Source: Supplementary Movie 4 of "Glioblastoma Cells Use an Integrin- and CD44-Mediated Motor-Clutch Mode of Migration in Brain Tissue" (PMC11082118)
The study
The authors plate human glioblastoma cells, either the high-passage line U251 or low-passage patient-derived lines, on 300 µm living slices of normal adult mouse brain, let them enter the tissue overnight, and film them to compare proposed mechanisms of cell migration.

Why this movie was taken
It is an example of a single cell together with brain vasculature, with no drug or knockout mentioned. Green is the tumour cell (the U251 cells stably express GFP-actin). Magenta is fluorescent isolectin B4, used to stain vasculature; captions of other movies in the set say microglia also appear in magenta. Single panel, swept-field confocal, 20x objective; images are maximum projections of z-planes about 10 µm apart, taken every 10 min. The printed clock runs from 0 to 520 min. Scale bar 50 µm.

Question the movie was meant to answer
How do the cell and the nearby vasculature move or change shape over time, if at all, and in what direction relative to each other?

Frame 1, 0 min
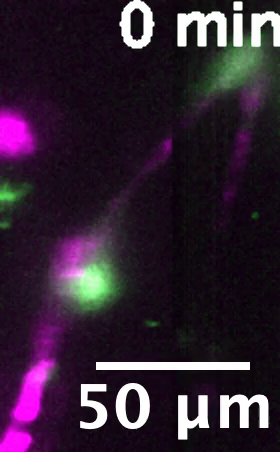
A human glioblastoma cell is sitting against a capillary in living mouse brain. GFP-actin marks the tumour cell, and isolectin B4 binds sugars on endothelium and its basement membrane, as well as on microglia. In other work, glioma cells commonly use vessels as invasion tracks. In a motor-clutch mode, actin polymerises at the front while myosin pulls actin rearward, and adhesions pass that pull to the substrate. A compliant vessel should then be drawn toward the cell as the cell advances. Migration driven by rear squeezing or by water flux could load the vessel differently, so vessel displacement reports on the force.

At the start, the cell has a compact, actin-rich body about 15–20 µm across, pressed against a rounded isolectin-positive swelling that could be vessel wall or a perivascular microglial cell. A faint GFP-positive extension leaves the body along the thin vessel, suggesting polarity toward the distant vessel fork. More diffuse GFP lies at that fork, about 80 µm away. It may be a second cell or the far end of this one; the vessel's abrupt dimming between them coincides with an image seam, so it need not be a real break. One frame cannot show movement or tension.

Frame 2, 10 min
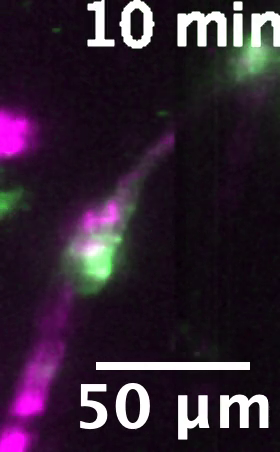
The tumour cell appears to be rearranging its actin along the vessel, but this first interval probably mixes real movement with a change of focus. Its GFP-actin body now sits about 6–7 µm closer to the fork, with a sharper cortex, a dimmer rounded rear and GFP-positive processes flanking the vessel ahead. This fits a front extended along the capillary, strengthening the earlier reading of polarity toward the fork.

The isolectin-positive swelling has moved the same way and now resolves into two lobes, while the vessel behind the cell lies a few micrometres nearer the cell's side. Traction could couple them, but a motile microglial cell could also reshape this fast. The fork's vessel branch has almost faded and detail near the cell has sharpened together, pointing to a focal shift, although the bright isolectin-positive body off to one side holds its place, arguing against simple sideways drift. One interval cannot establish pulling.

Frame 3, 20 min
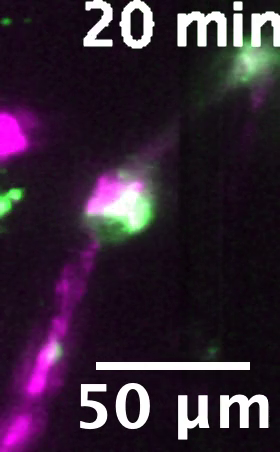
The tumour cell has moved its whole body toward the fork, so the polarity seen earlier is now becoming translocation. Its GFP-actin mass advances roughly 15–20 µm along the vessel, and its rear edge comes with it. That is fast for a glioma cell, so some of the step may be tissue or focal shift, but the isolectin-positive body off to one side holds its place. The cell also rounds up, with bright actin along one flank and a dim rear, which probably reflects cortical contraction after the front extended.

The adjoining isolectin-positive mass goes forward about 10 µm and overlaps the cell more, though a projection cannot show whether they are attached. Behind them, bright patches on the vessel shift several micrometres toward the cell and the wall looks narrower. A rear adhesion drawing the vessel along would fit, but refocusing could also narrow it. Ahead, the vessel has faded too much to show whether it is being pulled back.

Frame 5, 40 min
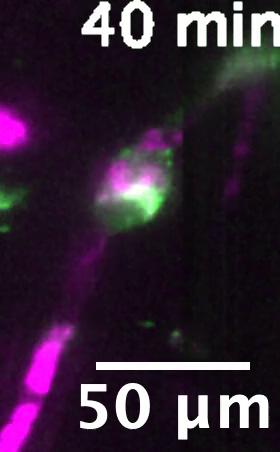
The tumour cell is now mostly stretching forward rather than hauling its whole body. Its leading side reaches roughly 10 µm further along the vessel and ends in a punctate GFP-actin rim, probably fresh protrusions or adhesions, while the rear edge gains only about 3 µm, mainly in the last 10 min. The bright actin band stays behind the front, beside a rounded GFP-poor rear that may hold the nucleus, so contraction could still be pulling that bulk forward.

The isolectin-positive lobes advance about 5 µm and stay embedded in the cell's outline, still consistent with wall or microglia carried along. Behind, a gap between bright vessel segments shifts about 4 µm toward the cell by 30 min, then slips back about 1 µm. The off-side body shifts 1–2 µm the same way, so the pull added in this interval is small.

The fork's branch has returned, so its fading was focal. The cell itself has kept the ground it gained by 20 min, so that abrupt step was mainly real movement, and the vessel behind came part of the way with it.

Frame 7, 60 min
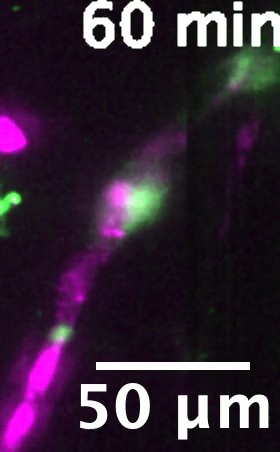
The tumour cell has stalled and is partly drawing in its front. Its dense GFP-actin mass slips back only 1–2 µm, about as much as the off-side body, so that is probably tissue shift. The punctate leading rim fades and the outline narrows, which fits failed protrusion, although the cell is blurrier by 60 min and some of its front and dim rear may have left focus.

The isolectin-positive lobe now moves rearward about 6–7 µm, mostly in the second 10 min, so it slips back beside the cell instead of being carried forward, as I suggested earlier. Rearward actin flow gripping the wall could do this, but so could a crawling microglial cell. The vessel gap behind slips about 4 µm away from the cell by 50 min and regains only part of it, giving no sustained pull.

A small GFP-positive spot on the vessel stands out again, roughly 35–40 µm behind the cell's rear. It has been there since the first frame, and it has moved about 16 µm cellward, much of it as the rear wall came forward in the first 30 min, so it did not form during this stall. A fragment bound to the wall, an old tail remnant or another cell's tip would all fit. The fork's GFP rounds into a body, favouring a second cell.

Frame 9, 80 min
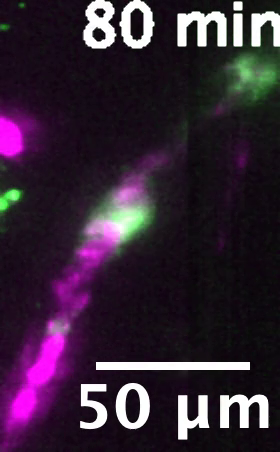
The tumour cell has reversed, and the vessel wall on both sides is converging on it, the clearest sign so far of the cell pulling the vessel. Its GFP-actin mass moves about 7 µm away from the fork in two similar steps, and dim GFP now flanks both sides of the isolectin-positive wall. Ahead, bright patches on the vessel and its faint branch slide about 5–6 µm toward the cell. Behind, the vessel's bright segments advance about 4 µm toward it, mostly in the first 10 min, and the wall between looks crumpled, as if shortened. The off-side body shifts only about 1 µm, so uniform drift cannot explain opposing displacements.

Actomyosin pulling through adhesions at both ends would fit. Vessel recoil could instead carry the cell, and focus affects the dim patches.

The isolectin lobe slips about 13 µm rearward, further than the cell, and now looks continuous with the vessel, which weakens my microglial reading. The rear GFP spot edges about 2 µm cellward, slips back by the same amount and dims.

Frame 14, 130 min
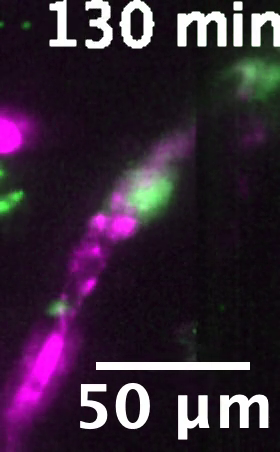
The tumour cell has resumed its advance toward the fork, and the nearby vessel wall is travelling with it. After a near-stall until 90 min, the GFP-actin body moves steadily, covering about 11 µm in all. The wall ahead, which had slid toward the cell by 80 min, now shifts about 8–9 µm toward the fork, so the convergence I called pulling has reversed. Simple front traction should draw that wall back. Recoil, pushing by the advancing cell, or pulling from the cell near the fork may instead move it; in an earlier brain-slice study six of eight U251 cells pulled the vessel at their front, but two pushed it (PMC6818150).

Behind, isolectin-positive spots follow by about 4–7 µm. The bright segment further back comes cellward about 4 µm by 90–100 min, then slides part of the way back, leaving a thin strand between them. This looks like wall stretched as the far piece springs back, probably through adhesion to the cell, though sharper focus exaggerates the beading. One lobe keeps pace beside the cell; the largest lags. The rear GFP spot moves about 7 µm cellward, mostly before the body does, fitting a retracting tail or a fragment carried by the wall.

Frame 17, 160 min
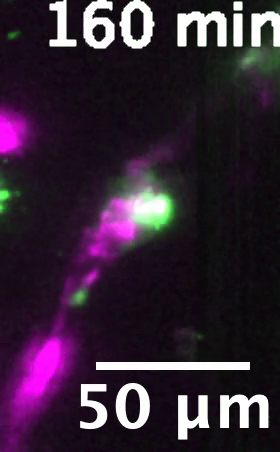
The tumour cell has stopped advancing and appears to be contracting. Its GFP-actin body becomes compact and much brighter, while slipping back 3–5 µm as the off-side body stays put. Cortical actomyosin contraction would fit, although sharper focus probably adds to the brightness. Isolectin signal now overlaps the body, but in a projection this may be wall above or below it.

Behind, a faint GFP wedge tapers along the lobes toward the rear GFP spot, which moves about 7 µm cellward, mostly in the last 10 min. The neighbouring isolectin-positive rod moves only about 3 µm, so carriage by the wall no longer explains the spot well; a retracting tail is likelier, though no continuous link shows. The largest lobe barely moves and the far bright segment stays put, leaving a longer strand.

Ahead, the faint wall shifts slightly cellward, hinting at renewed local convergence. However, the GFP body at the fork moves about 5 µm away and isolectin patches there appear to recede, so the cell is not drawing the whole vessel in.

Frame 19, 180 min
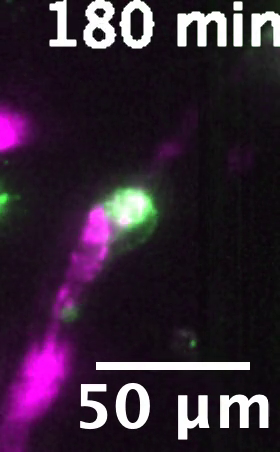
The vessel wall appears to be recoiling from the tumour cell on both sides, as if the grip inferred from earlier convergence had loosened. Behind, the isolectin-positive lobes slip about 7 µm rearward, mostly by 170 min, and the strand to the far bright segment shortens, although that segment itself moves back 2–3 µm. Ahead, the wall patch beside the cell disappears and a more distal one edges about 3 µm toward the fork, leaving a faint gap. Weakening adhesions would allow this, but a focal change could produce the gap.

The second GFP body, which had been moving outward past the fork, leaves the field by about 180 min, leaving only haze. Whatever load it put on the wall there may have changed as it went, so loss of its grip is another way for the wall to relax.

The tumour cell moves about 7 µm in two even steps, mostly sideways across the vessel axis and slightly away from the fork, while the off-side body stays put. Its forward GFP haze is gone, its actin spreads into a rounder, mottled body, and a dim, thin-rimmed lobe persists on the outer flank, possibly a bleb or nuclear bulge.

The rear GFP spot reverses about 6 µm with the wall, so my retracting-tail reading weakens; a wall-bound fragment fits better.

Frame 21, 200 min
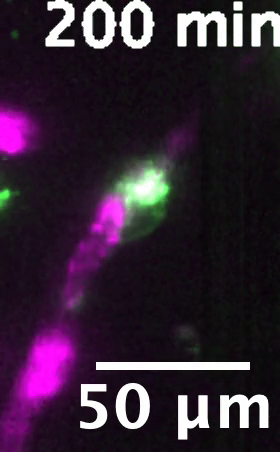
The tumour cell has resumed its advance toward the fork, now drawing the vessel behind it along too, so the recoil seen by 180 min was short-lived. Its GFP-actin body moves about 8 µm, slightly more in the first 10 min, and changes from a compact ball to a ragged mass with faint GFP reaching the wall ahead, suggesting renewed protrusion. The isolectin-positive lobe follows by about 5 µm.

The rear GFP spot and far bright segment stay put for 10 min, then shift about 3–4 µm cellward. This lag fits tension passed down the wall by adhesions, but the off-side body also shifts about 2 µm late, so some is tissue movement. The far segment is therefore not the fixed anchor I inferred earlier.

Ahead, the wall patch moves about 3 µm away, toward the fork, not back toward the cell as simple front traction predicts; recoil, or the cell pushing wall ahead of it, would fit better. The thin-rimmed lobe persists and trails the actin, making a GFP-poor nuclear region likelier than a transient bleb.

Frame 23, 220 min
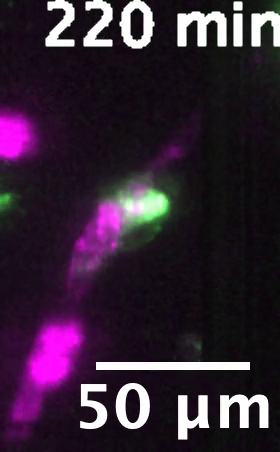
The tumour cell has slipped back from the fork while the vessel closes in from both sides, repeating the convergence seen by 80 min and strengthening the case that it pulls on the wall. Its GFP-actin retreats about 5–6 µm in two steps, compacting into a bright, smoother band, as actomyosin contraction would produce. Ahead, the isolectin-positive wall moves about 3–4 µm cellward and resolves into a thin strand reaching a patch over the cell. Behind, the far segment advances about 5 µm, mostly in the first 10 min. The off-side body shifts only 1–2 µm rearward, so drift cannot explain these opposing movements, though passive recoil could contribute.

Between them, the wall bunches into a shorter, thicker mass beside the cell. The rear GFP spot speeds up, travelling about 13 µm cellward and outpacing nearby isolectin patches at about 7 µm. That revives the retracting-tail reading over a wall-bound fragment, still without a clear link. The GFP-poor lobe goes back with the body, fitting a nucleus.

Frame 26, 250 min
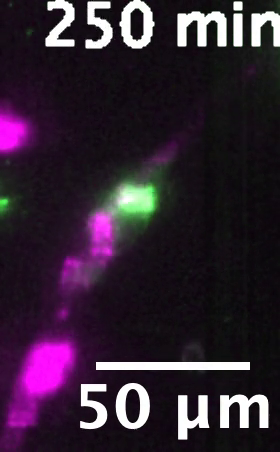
The vessel behind the tumour cell is recoiling while the cell nearly holds its place, so the convergence seen by 220 min is undone on the rear side. The far isolectin-positive segment slides about 5–6 µm away from the cell and the nearest lobe about 4–5 µm, both fairly steadily. The off-side body shifts 1–2 µm the other way, so drift is not the cause. The bunched wall draws out into two offset lobes, with a bead on a thin strand, as elastic wall would if rear adhesions slipped, though partial refocusing could add to the gaps.

The GFP-actin body moves only about 3 µm, mostly sideways by 230 min, and becomes a compact block. It is probably still contracted, without advancing. The wall ahead barely moves, so this release is one-sided.

The rear GFP spot goes back about 3 µm with the wall, so it is probably wall-bound, and my revived retracting-tail reading weakens. The GFP-poor lobe's rim fades into haze by 240 min, so it no longer informs on the nucleus.

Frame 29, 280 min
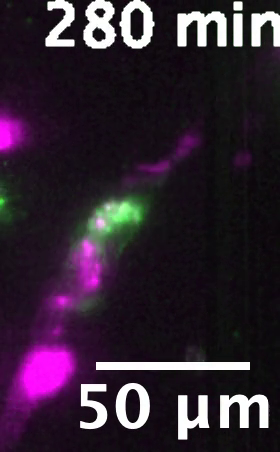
The tumour cell is backing away from the fork, and the vessel on both sides is going with it, so it is probably being carried by a recoiling wall. The GFP-actin body retreats steadily, about 8 µm. The isolectin-positive lobe behind it moves about 10 µm, mostly in the first 20 min, the bead further back about 5–6 µm, and the far segment only about 1 µm. The wall is therefore bunching against that segment. A cell crawling backward by traction should instead draw the wall behind toward itself. The off-side body shifts 1–2 µm, too little for drift to explain this.

Ahead, the wall follows by about 5 µm, so the release I called one-sided at 250 min now involves the front too. Front adhesions could be dragging it, but its sharper strand also suggests refocusing.

The compact actin block becomes a mottled arc along the wall, perhaps as contraction relaxes. Isolectin-positive puncta appear over it; these may be overlying wall or internalised lectin. The rear GFP spot keeps pace with the lobe, favouring a wall-bound fragment.

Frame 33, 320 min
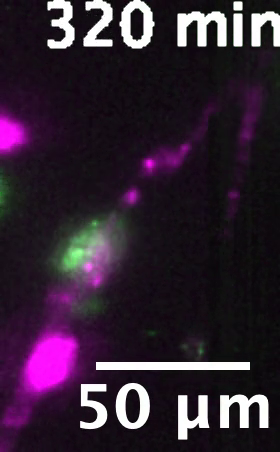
The tumour cell keeps retreating from the fork, but the vessel behind now comes forward to meet it, so passive recoil no longer explains everything. In the first 10 min the cell and the adjoining isolectin-positive wall still go back together, about 5–6 µm, the cell's fastest step. It then pauses, and from 300 min its GFP-actin retreats again at about 4 µm per 10 min, to about 14–15 µm in all, while the bead and the far segment return toward the cell, the segment ending about 3–4 µm closer. The off-side body stays put. A cell pulling from its rear side would produce this, so the carriage I inferred at 280 min probably gave way to active backward traction.

The cell also slides over the lobe, which barely moves net, and its actin gathers on the rearward outer flank, perhaps as polarity reverses.

Ahead, it uncovers a thin, kinked, beaded strand, suggesting slack rather than taut wall. The fork branch reappears too, so focus has changed there and its displacement is unreliable. The rear GFP spot goes back and returns with the bead, supporting a wall-bound fragment.

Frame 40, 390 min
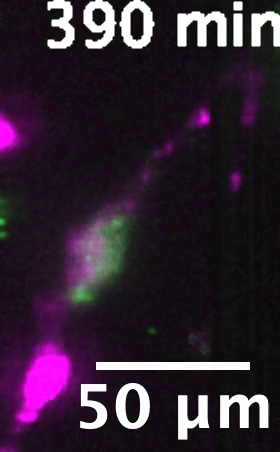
The tumour cell ends its retreat by shifting its actin to the opposite flank of the vessel, then edges forward. It first advances about 4 µm by 330 min, falls back about 6–8 µm by 340 min, and over the same step the GFP-actin along one flank gives way to an arc on the other side of the isolectin-positive wall, which is complete by 350 min. A dim GFP flank already lay on that side at 320 min, so the cell probably straddles the wall and has redistributed its cortical actin. Crawling around the capillary would also fit, and wall displaced or twisted by the cell would look similar in projection.

Behind, the far segment comes another 3 µm cellward by 340 min and the piece beyond it about 7 µm, extending the rear pull inferred at 320 min. Both then reverse, mostly after 370 min, the segment by about 8 µm, suggesting release.

Ahead, the kinked strand straightens by 360 min and thins, as slack wall would under tension, though focus may contribute. Its distal patch edges about 4 µm cellward by 380 min, then returns forkward as the cell advances 4–5 µm. Front traction could explain the first movement, but not the return.

The rear GFP spot brightens and appears to merge with the body, so my wall-bound-fragment reading now looks doubtful; a tail is likelier.

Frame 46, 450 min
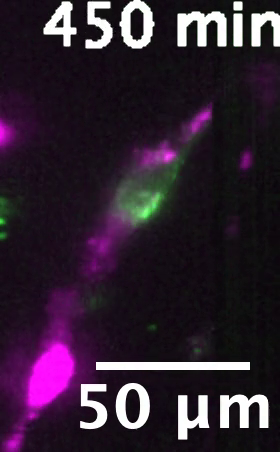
The tumour cell is now advancing strongly toward the fork while drawing the wall ahead toward itself, the best match so far to motor-clutch front traction. Its GFP-actin mass moves roughly 20 µm, slowly at first and fastest in the last 10 min. Meanwhile a bright isolectin-positive patch ahead travels about 20 µm cellward, some 15 µm of it between 400 and 420 min, and a second bead follows it in from 420 min, as if wall were being reeled in, although beaded wall makes identity uncertain. The off-side body's tip draws back only about 3 µm.

The cell becomes spindle-shaped, with a thin GFP process along the wall ahead and, from 430 min, bright actin streaks toward its rear, probably contractile bundles. Behind it, wall slips about 3 µm rearward until 420 min. Pulling at the front with relaxation behind is the pattern most U251 cells gave in an earlier slice study, at about 4 nm/s against roughly 12 nm/s at the front here (PMC6818150). After 420 min the rear wall instead follows the cell forward by about 6 µm, consistent with adhesions transmitting tension. In the last step the wall ahead also shifts a few micrometres forward, so recoil may add to the cell's final advance.

The rear GFP spot separates, goes back and returns with the wall, and fades; the tail reading at 390 min now looks wrong, and a wall-bound fragment is likelier.

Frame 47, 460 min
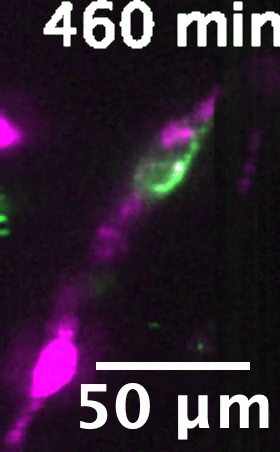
The tumour cell is still advancing toward the fork, but the wall ahead is now travelling with it, so the motor-clutch match I drew at 450 min weakens. The GFP-actin body gains about 9–10 µm or slightly more, and the isolectin-positive patch beside its front moves about 9 µm with it, undoing about half of its earlier cellward displacement. Front traction should draw that patch back; recoil of the pulled wall, or the cell pushing it along, could carry both. The GFP body once at the fork is no longer in view, so pulling by that cell would have to come from outside the field.

Behind, the wall follows by about 4 µm and the far bright segment by about 3–4 µm. Displacement falling with distance fits a compliant wall dragged through adhesions. Small landmarks elsewhere shift only about 1 µm, but the off-side body's tip extends 3–4 µm, so it is a poor fixed reference here.

Actin now forms a continuous bright arc along the outer flank, running into a beaded process on the wall ahead. This is probably a contractile cortical bundle linked to adhesions, curving around a GFP-poor region that may hold the nucleus. Sharper focus may add to its brightness.

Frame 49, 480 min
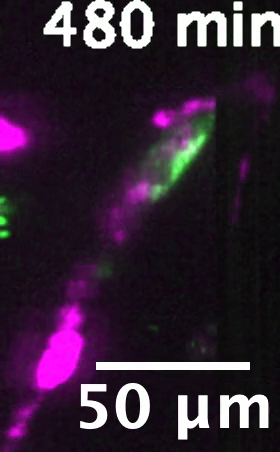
The tumour cell is still advancing, and the vessel behind and at the fork is drawing in toward it, so front traction regains some of the support it lost at 460 min. The dense GFP-actin moves about 8–9 µm while the rear tip almost stays put, so the cell lengthens; its actin arc straightens into a thick oblique bar, as a bundle under tension might.

Ahead, the fork patch comes back about 4 µm, mostly in the first 10 min. Beads on the fork's branch slide about 7 µm the same way, but that carries them down the branch and past the cell rather than toward it, and their brightness changes enough to make their identity uncertain. Behind, displacement toward the cell falls from about 6 µm beside it to 4 µm at the far segment and about 1 µm beyond, strengthening the compliant-wall reading. The off-side body's tip extends 2–3 µm.

The isolectin-positive patch beside the front moves about 7–9 µm mainly sideways, away from the cell, and the strand bows. Slack wall may be buckling, or the cell wedging past it. The seam hides the link to the fork, and focus may affect the faint branch. The rear GFP spot again moves with the wall.

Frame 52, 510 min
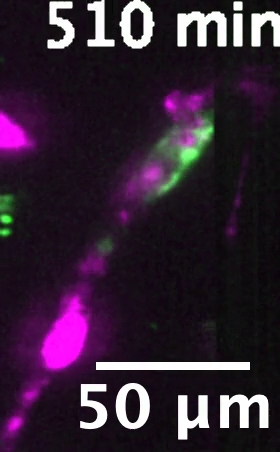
The tumour cell has stalled, but the vessel behind it is still being reeled in, so the cell appears to be hauling wall without moving itself. Its densest GFP-actin stays put and its front gains at most 2 µm, although the seam cuts the front off and may hide more. Its actin bar resolves into a bright focus and a thin rearward band lengthening about 2 µm, possibly a contractile bundle or tail.

Behind it, the isolectin-positive patch, bead and far segment move about 5–6 µm cellward, fastest in the first 10 min, and the patch slides into the cell's outline. Neighbouring landmarks shift only 1–2 µm. The fall-off with distance at 480 min has flattened as far as that segment, as if slack has been taken up. The rear GFP spot keeps pace, at about 7 µm.

Ahead, the wall bunches against the cell, but its near patch moves about 6 µm forkward, mostly late. Wall on both sides is therefore passing a stationary cell, which front traction alone does not explain. Release and recoil of the bunched wall could do it, as could pulling from beyond the field; the GFP body seen earlier at the fork is no longer there to do so.

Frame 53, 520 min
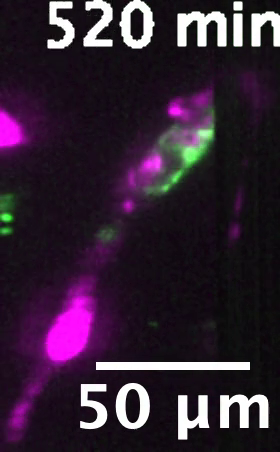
The tumour cell stays stalled while the wall on both sides closes in on it, so the movie ends in another convergence. Its brightest GFP-actin focus hardly moves; the front draws back and the rear tip comes forward by about 1–2 µm each, as mild actomyosin contraction would produce. Behind, the isolectin-positive bead and the GFP spot advance about 4 µm, the far segment about 3 µm and the wall beyond it about 2 µm. Other small landmarks shift about 1 µm the same way, and blurring of the furthest wall suggests refocusing, so the net pull is modest.

Ahead, the near patch comes back about 2 µm, so the one-way passage of wall past the cell at 510 min has not continued. The off-side body's tip withdraws about 3 µm, perhaps changing shape, making it a poorer reference here.

Repeated convergence and release favour intermittent adhesion-based traction on a compliant vessel, as in a motor-clutch mode. Episodes when cell and wall moved together still leave recoil or pulling from elsewhere possible.

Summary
A glioblastoma cell crawls back and forth along a brain capillary that yields as it moves. GFP-actin shows the cell's protrusions and contractile-looking bundles, while isolectin B4 marks the wall. The cell jumps about 30 µm toward the vessel fork in the first 30–40 min, with wall behind following about 11 µm, and is about 23 µm ahead by 80 min after a slight reversal. It then alternates between advance and retreat, with wall closing in on both sides at 80 and 220 min and relaxing after each. A second GFP body at the fork leaves the field by about 180 min. The cell retreats roughly 25 µm between about 240 and 340 min, shifts its actin to the capillary's other flank, then elongates and advances strongly until 480 min before stalling. Net travel is about 50 µm. The far bright wall segment behind ends roughly 20–25 µm closer to the fork, if it is the same piece. The tip of the off-side body wanders by several micrometres, so it is only a rough reference.

The best working model is intermittent actomyosin traction through adhesions to compliant wall. Neither force nor adhesion was measured, and recoil, pushing or pulling from elsewhere remains possible.

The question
Partly answered. Cell and vessel clearly move, and the vessel deforms. Wall behind often follows the advancing cell, most convincingly in the first 30 min and from 420 to 520 min, when the far segment gains about 22 µm; over single 10 min steps the two are only weakly correlated. Wall ahead sometimes moves toward the cell, opposite to its advance, best at 400–420 min, when wall behind also relaxes. That is the pattern six of eight U251 cells gave in an earlier slice study, where the other two pushed the vessel (PMC6818150). At 80 and 220 min both sides converge, but the cell is then slipping back. At 130 and 460 min the wall ahead instead travels forward with the cell, and at 280 min cell and wall retreat together. The authors caption this movie as a U251 cell pulling on vasculature, and motor-clutch traction is supported but not proven. In their companion movie of many U251 cells, one vessel end with only faint GFP puncta on it also moves about 20 µm and comes back, so wall motion alone does not show which cell, if any, is pulling. Focus changes, shifting patch identity and the image seam make front displacements least reliable.

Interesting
1. The bright vessel behind changes from separate rods (0, 80 min) to a compact ovoid (from about 220 min to the end). Wall could be bunching, or a pericyte, perivascular microglial cell or lumen changing shape. I am fairly sure of the shape change, unsure of the cause. Pericyte and microglial reporters, with finer z-sampling, would separate these.

2. A small GFP spot lies on the wall behind the cell from the first frame to the last and often moves with it. The tumour cell may have left a membrane fragment before filming, or host cells may have taken up GFP. Confidence is low to moderate, because it sometimes outpaced the wall and briefly merged with the cell. Membrane labelling and correlative electron microscopy could test this.

3. By 520 min isolectin signal lies within the cell's outline, bordered by an outer actin arc. The cell may partly wrap the capillary, or contain internalised lectin. Overlap is clear, but enclosure is uncertain in projection. High-resolution 3D imaging with basement-membrane and endosome markers would distinguish them; blocking integrin or CD44 would test whether adhesion is needed.

